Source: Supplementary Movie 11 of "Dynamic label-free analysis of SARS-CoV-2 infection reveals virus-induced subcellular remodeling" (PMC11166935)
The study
The authors film living U2OS-ACE2 cells (human U2OS line made to express the virus receptor ACE2) by holotomographic microscopy, which maps refractive index without dyes. Machine learning outlines cells and organelles so that their shape, position and dry mass can be followed with or without infection.

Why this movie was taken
It is one of five representative movies of cells infected with the Wuhan strain (label "W"), to be compared with other conditions. Right: refractive index in grey (brighter is higher). Left: the same field with computed masks, not fluorescence: nuclei cyan, nucleoli magenta, mitochondria red, lipid droplets green; thin pale lines appear to be the cell outlines. Images are maximum projections along z (-2 to +6 µm around focus). The printed clock runs from 00h00min to 22h00min; imaging began about 2-3 h after virus was added, so the clock probably does not start at infection. The frame interval is uncertain (analysis used 12 min; the file suggests about 30 min). Scale bar 20 µm.

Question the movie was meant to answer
Do the cells and their nuclei, nucleoli, mitochondria and lipid droplets change over time after infection, and if so how and when?

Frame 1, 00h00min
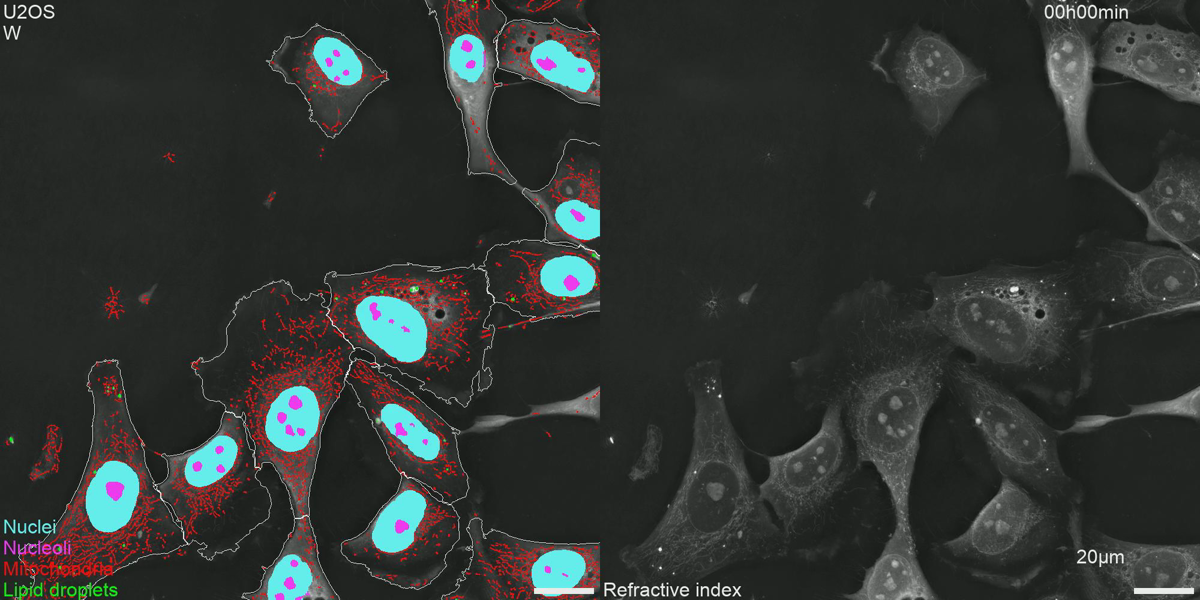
These U2OS cells carry ACE2, the receptor that SARS-CoV-2 spike binds, so the virus can enter and, from other work, replicate its RNA in the cytoplasm on remodelled ER membranes. Each organelle tracked here serves a host function the virus could divert: nucleoli build ribosome subunits, mitochondria supply ATP and support antiviral signalling, and lipid droplets store neutral lipid for fuel and membranes. The experiment asks whether and when these change. Contrast comes from dry-mass density, so nucleoli packed with RNA and protein stand out from the more dilute nucleoplasm; nothing labels virus, so individual cells cannot be called infected.

At this early stage the cells look healthy. They are flat and adherent, with broad thin lamellae or tapered processes, and touch their neighbours while each outlined cell holds a single nucleus, giving no sign of fusion. Nuclei are smooth and oval, with one to several compact nucleoli. Mitochondria form short threads, dense around the nucleus and sparser toward the edge, and lipid droplets are few. Two cells already contain round, low-index vacuoles, probably swollen endosomes or macropinosomes; uninfected cells in companion control movies form similar ones, so they need no viral cause. Mitochondrial masks on isolated fragments outside cells are probably segmentation errors.

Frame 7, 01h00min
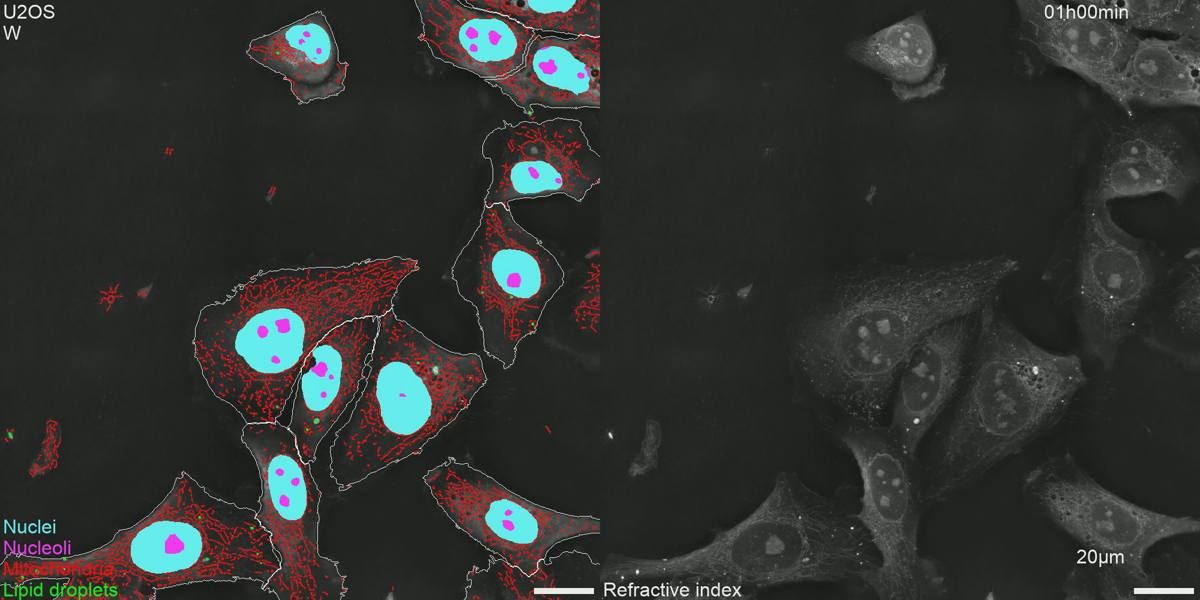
The cells spend this hour crawling and changing shape, which points to a working actomyosin cytoskeleton and adhesions that still turn over. The central cell pushes its lamella forward, thins its tail, then releases it and spreads; its nucleus travels roughly 25 µm while debris on the substrate stays put, so this is real migration. Its mitochondria move with it: the once sparse lamella fills with threads, many aligned along a new pointed protrusion, probably carried on microtubules. The isolated cell contracts, becoming smaller and denser, so its brighter appearance probably reflects thickening rather than new mass.

In the vacuolated cell, the largest vacuole is no longer visible and small ones remain, fitting turnover of endosomes or macropinosomes. Its nucleoli have not disappeared: the mask keeps only one tiny patch, but dense nucleolar bodies persist in the refractive index. Outlined cells still have one nucleus each, and nothing here requires infection to explain it, since uninfected U2OS cells also migrate.

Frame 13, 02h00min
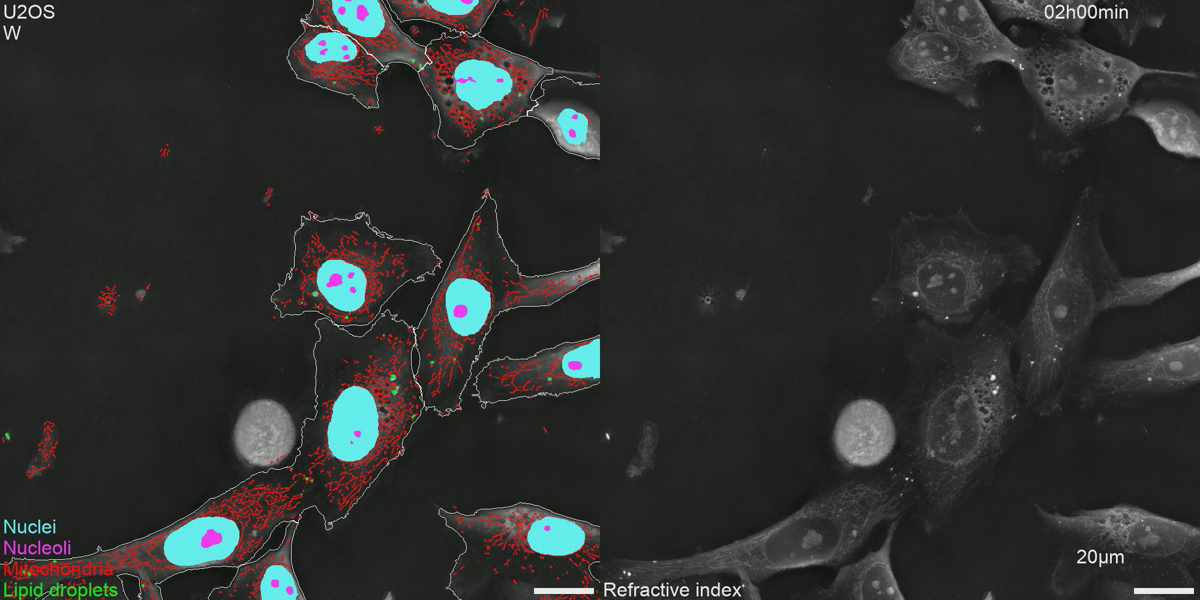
The striking change is that the large central cell appears to withdraw its lamella and become a dense, smooth sphere about 20 µm across, within roughly half an hour. It was flat with clear nucleoli midway, so mitotic entry is the likeliest explanation: cortical tension rounds the cell while nucleoli dissolve. No chromosomes are resolved and the missing masks do not prove nuclear breakdown, so detachment or early death remains possible.

Its smaller neighbour pulls in its rear and apparently crosses the large cell, then re-spreads beyond it with the same pattern of one large and two small nucleoli. The two nuclei briefly share one outline, but the cells separate, so this was overlap, not fusion. The isolated cell also re-spreads and contacts a neighbour, confirming reversible contraction.

One upper cell fills with low-index vacuoles, probably swollen endosomes or macropinosomes, indicating altered membrane traffic. Its mitochondria remain distributed around them. Vacuolation varies strongly between cells, and uninfected cells in companion movies also form such vacuoles, so it is not a marker of infection.

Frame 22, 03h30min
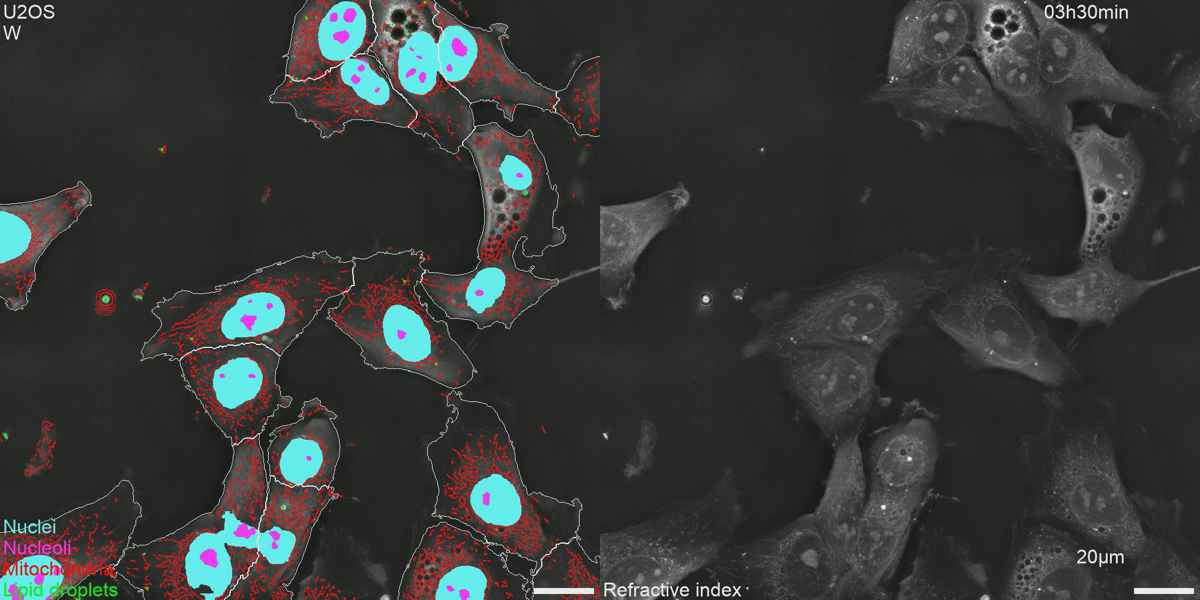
Two neighbouring cells divide in succession, which settles the earlier question: the dense sphere was a mitotic cell, not a dying one. By 02h30 it has split into two round daughters, each with a dense bar, probably condensed chromosomes. Meanwhile the adjacent large flat cell rounds up and is itself a joined pair by 03h00. Both pairs re-spread within about an hour, as cortical tension relaxes and adhesions rebuild. Their mitochondria spread through the new cytoplasm, and one first-pair nucleus goes from lobed to oval with two small nucleoli, fitting nucleolar reassembly as rRNA synthesis resumes. Small nucleoli here therefore need no viral explanation. Whatever these cells' infection status, they could still complete mitosis. The touching nuclear masks near the lower daughters probably reflect crowding or overlap, not fusion.

The vacuolated upper cell crawls toward the middle and narrows, and its many small vacuoles give way to fewer, larger ones, probably by fusion of endosomes or macropinosomes. Another upper cell also holds large vacuoles beside its nucleus, but the cause remains open.

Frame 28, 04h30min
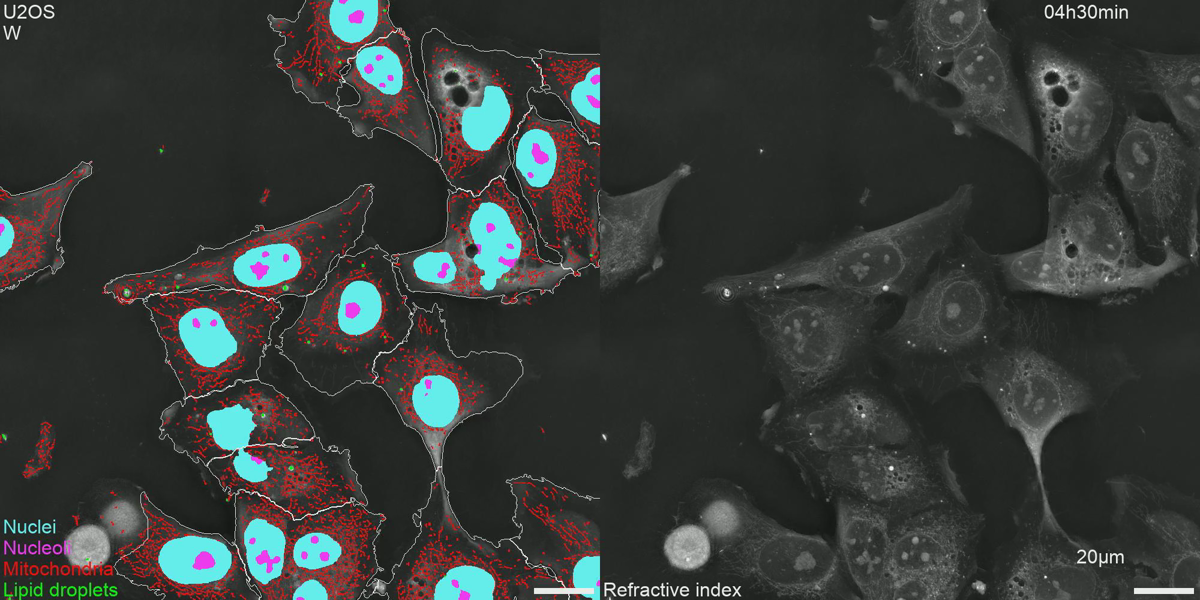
Another cell at the lower left probably divides. It goes from flat to a dense, contracted teardrop by 04h00 and is replaced by two adjoining spheres, each about 14 µm across, by 04h30. This matches the tempo of the earlier divisions, but no chromosomes are resolved, so rounding of two separate cells or death remains possible.

The migrating vacuolated cell has run into the cell ahead of it, and one outline now encloses both nuclei. Spike on infected cells can fuse ACE2-bearing neighbours in other work, so fusion is worth watching for. A dense crescent of the second cell still seems to flank the first, favouring overlap for now; only separation or persistent sharing would decide.

A lower cell crawls nearly 40 µm upward, drawing out a thin tether to the neighbour it leaves, so traction outpaces release of its rear contact. In the other vacuolated cell, large vacuoles press beside the nucleus; its nucleoli remain faintly visible although their masks vanish.

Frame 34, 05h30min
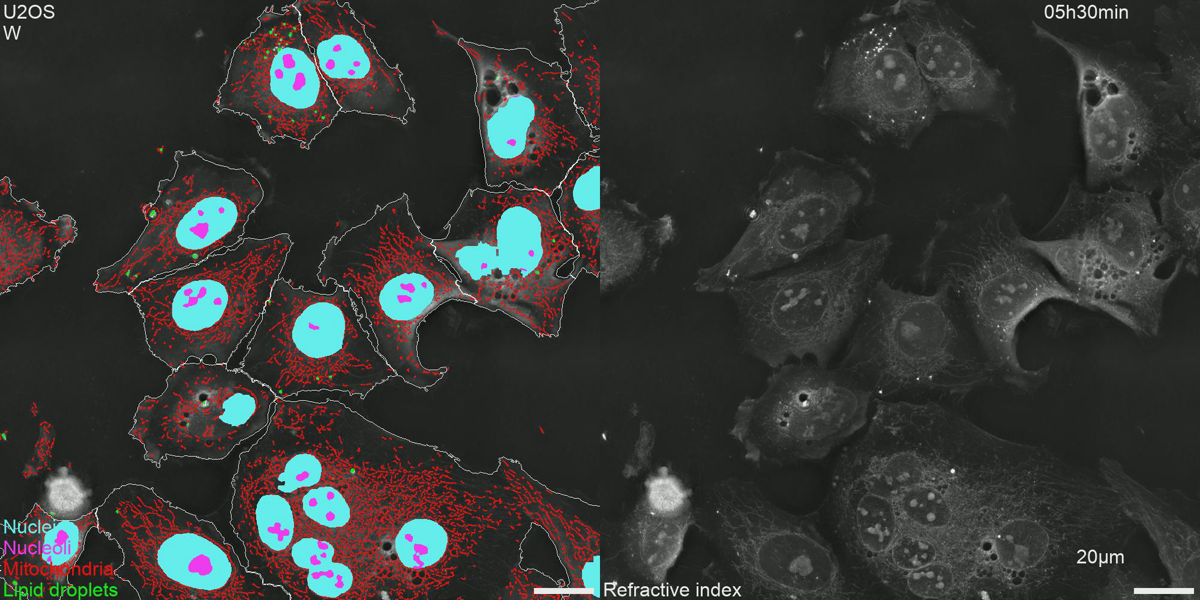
Several lower cells now appear to have fused into one syncytium, the strongest sign so far of infection. At 04h30 outlines still separated most of them, with one already enclosing about three nuclei; by 05h00 a single outline joins them, and by 05h30 it encloses about six nuclei. Overlap looks less likely, because the nuclei cluster within a broad, continuous mitochondrial field with no internal cell edges. Two of these nuclei probably belong to daughters of the divisions completed one and a half to two hours earlier, so recently divided cells can fuse. Newly made spike at an infected cell's surface probably binds ACE2 on neighbours and drives membrane fusion, as known from other work (PMC10507024); no virus is labelled here. The nuclei keep discrete nucleoli and the mitochondria remain threadlike, so shared cytoplasm has not visibly collapsed either organelle.

The tethered cell escapes: its tether thins, then is gone, and it reaches the vacuolated pair, whose two nuclei still share an outline, so fusion there stays possible. At the lower left, one sphere re-spreads with a nucleolated nucleus, supporting division, while the other remains dense and rough-edged, delayed or perhaps dying.

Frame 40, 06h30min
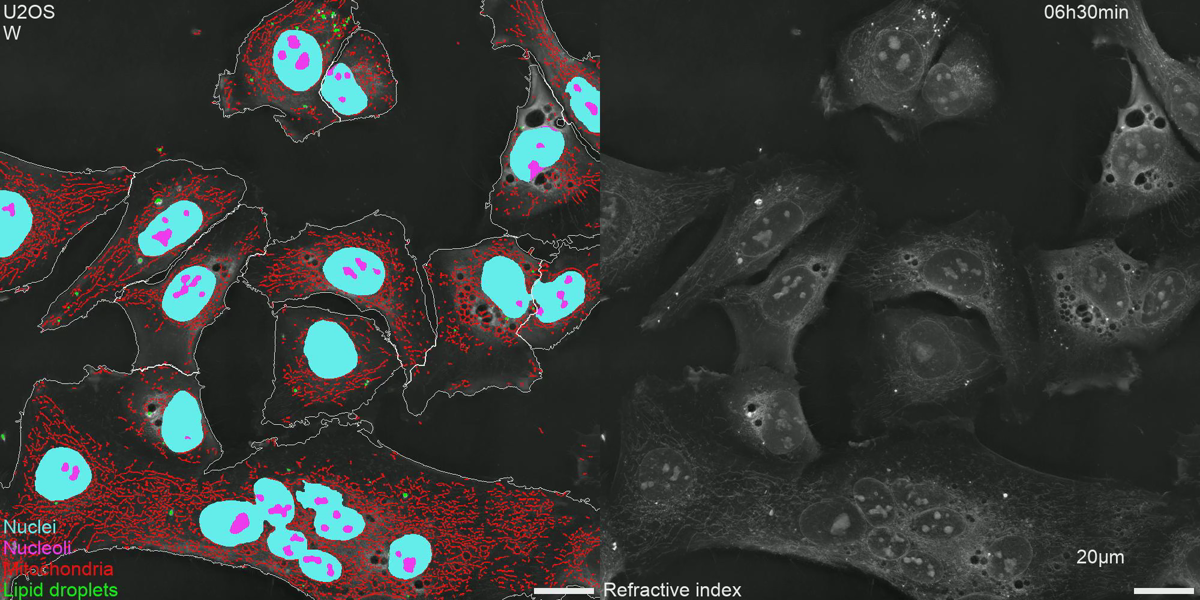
The syncytium keeps recruiting neighbours, going from about six nuclei to eight within the hour. The large lower cell, recognisable by its single big nucleolus, loses its boundary by 06h00, and the spreading lower-left cell follows by 06h30. Mitochondrial threads now run continuously across both former borders, favouring cytoplasmic merging over overlap. Spike-ACE2 fusion is the likely driver, since each merger would spread spike over a larger surface touching new ACE2-bearing cells. The large nucleus travels almost 20 µm to the nuclear cluster, probably pulled along microtubules by dynein, as in other syncytia. Nucleoli stay compact and mitochondria threadlike.

Not every contact fuses: in the vacuolated pair, a border reappears between the nuclei and they move apart, so the shared outline noted earlier was overlap. The vacuolated member still holds many vacuoles, so vacuolation and fusion are not tightly coupled here. At the lower left, the dense sphere is gone and only one nucleated cell remains there; the sphere probably detached or died, though merging with its neighbour cannot be excluded.

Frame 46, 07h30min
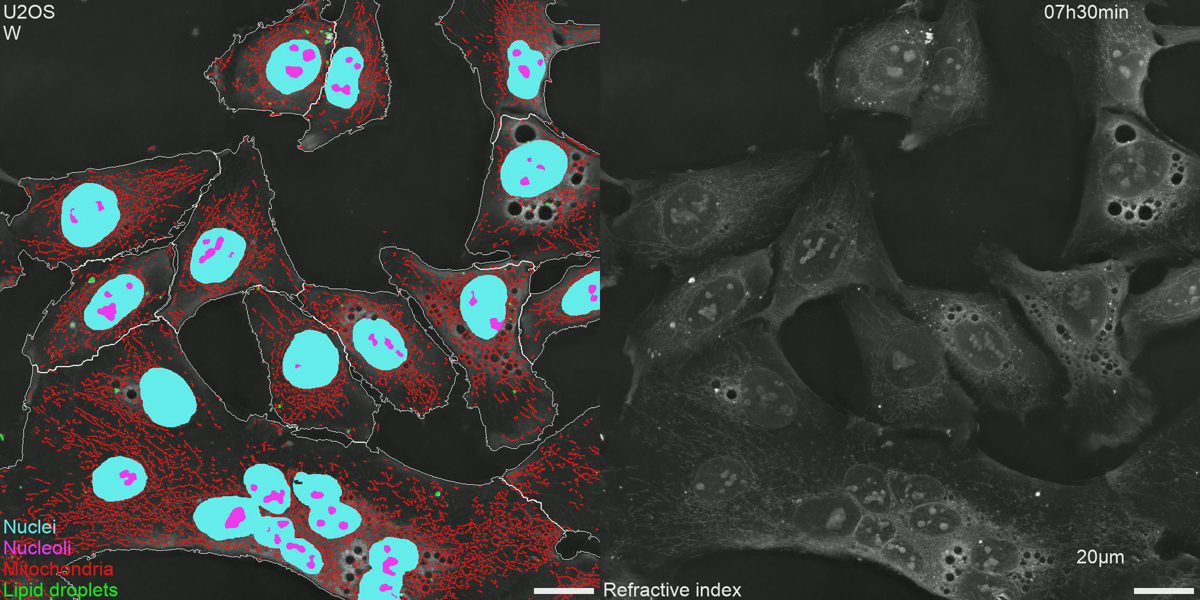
The syncytium probably absorbs a ninth cell and perhaps a tenth, while its nucleoli and mitochondria keep their form. The small cell with two perinuclear vacuoles already shares its outline at 06h30, so my count of eight may have missed it, but it is still compact and dense. By 07h30 it has flattened, and mitochondrial threads fill the former gap, as expected if cytoplasm and cortex merge. Another nucleus enters from below beside the cluster's outer nucleus; the shared outline suggests fusion, but overlap remains possible. A newcomer on the far side touches the syncytium yet keeps a border.

The cell above releases its contact with the small cell by 07h00 and crawls away, so ACE2-bearing cells can still touch and part unfused, perhaps because local spike is too low.

In the upper vacuolated cell, large vacuoles multiply around an intact, nucleolated nucleus, probably through endosome or macropinosome swelling and fusion. That cell remains mononucleate, again separating vacuolation from syncytium formation.

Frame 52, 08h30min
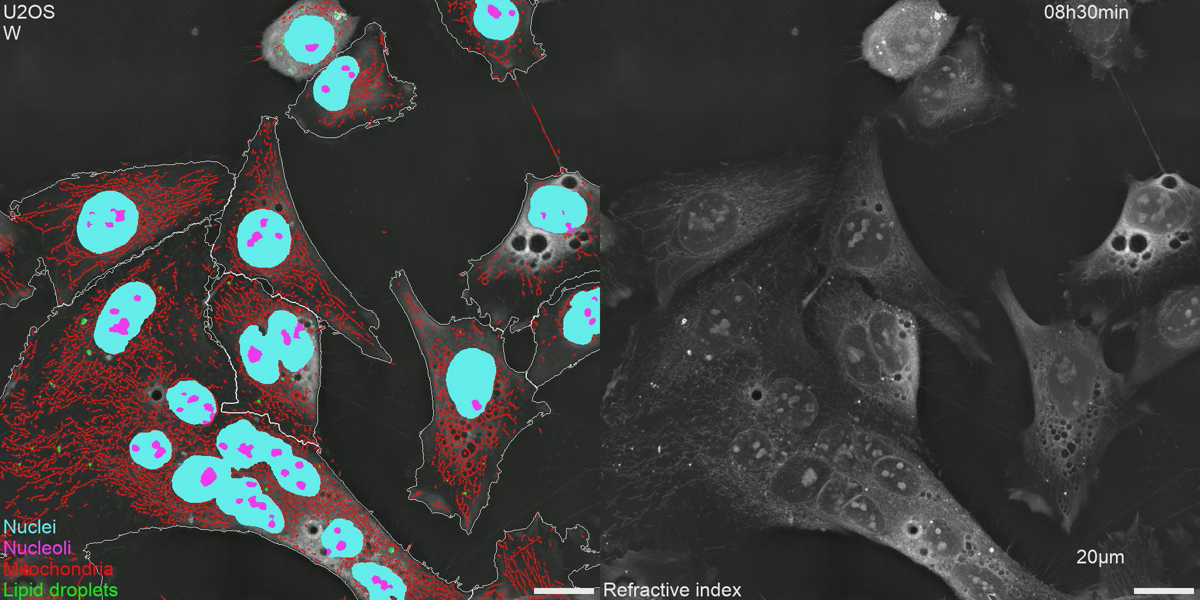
The syncytium gains probably an eleventh nucleus and contracts as one body. The elongated neighbour on its upper side loses its border by 08h00, and by 08h30 mitochondrial threads run across the former boundary. The two doubtful nuclei at the lower end remain inside the retracting, tapered body, which strengthens the case for fusion there; the bordered newcomer on that flank parts from it, so that contact did not fuse. Two outlying nuclei close from about 40-45 to 25 µm from the nearest large nucleus of the main cluster, consistent with dynein-driven gathering plus cortical contraction. Nucleoli stay compact.

Beside it, two cells separated by a border at 08h00 share one outline by 08h30, with their nuclei pressed together. This may be a second fusion, but overlap already misled me once.

The upper vacuolated cell shrinks and densifies around its swollen vacuoles, drawing a thin tether from its departing neighbour. It may be stressed, though reversible contraction is possible. At the top, another cell rounds and leaves retraction fibres, fitting mitotic entry or early death.

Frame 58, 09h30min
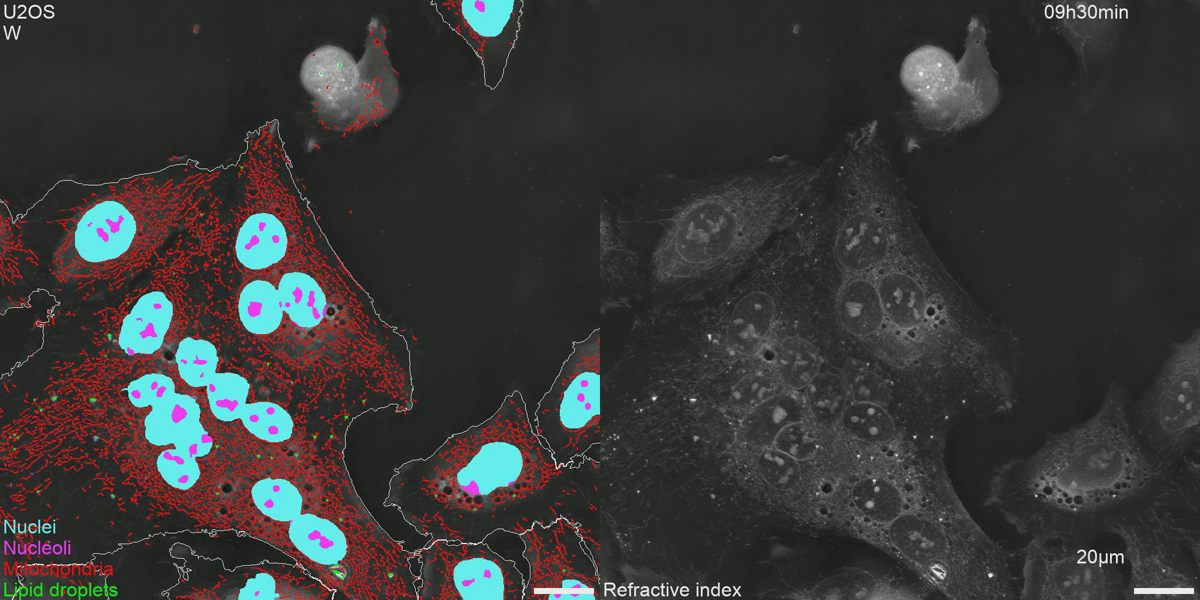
The syncytium makes its largest jump yet, taking in three more nuclei within half an hour for about fourteen in total. By 09h00 the borders of the neighbouring paired nuclei and of the elongated cell above them vanish together. The pair's compact, dense body flattens and mitochondria fill the former gaps, which fits cytoplasm spreading through a shared cortex better than overlap. Each merger probably exposes more spike to ACE2-bearing neighbours. Fusion outpaces nuclear gathering: the new nuclei stay apart from the main cluster. Nucleoli remain compact and mitochondria threadlike.

The upper-left cell loses its border by 09h30, but its body still looks denser and sharply edged, so overlap remains possible.

At the top, the rounding cell shrinks to a granular sphere about 19 µm across and its neighbour contracts beside it; mitosis, detachment and death are all possible. The vacuolated upper cell breaks its tether, stretches, and is then no longer in view, having probably crawled out of the field. The cell below it narrows, then re-spreads about 20 µm away, still mononucleate, so its contraction was reversible.

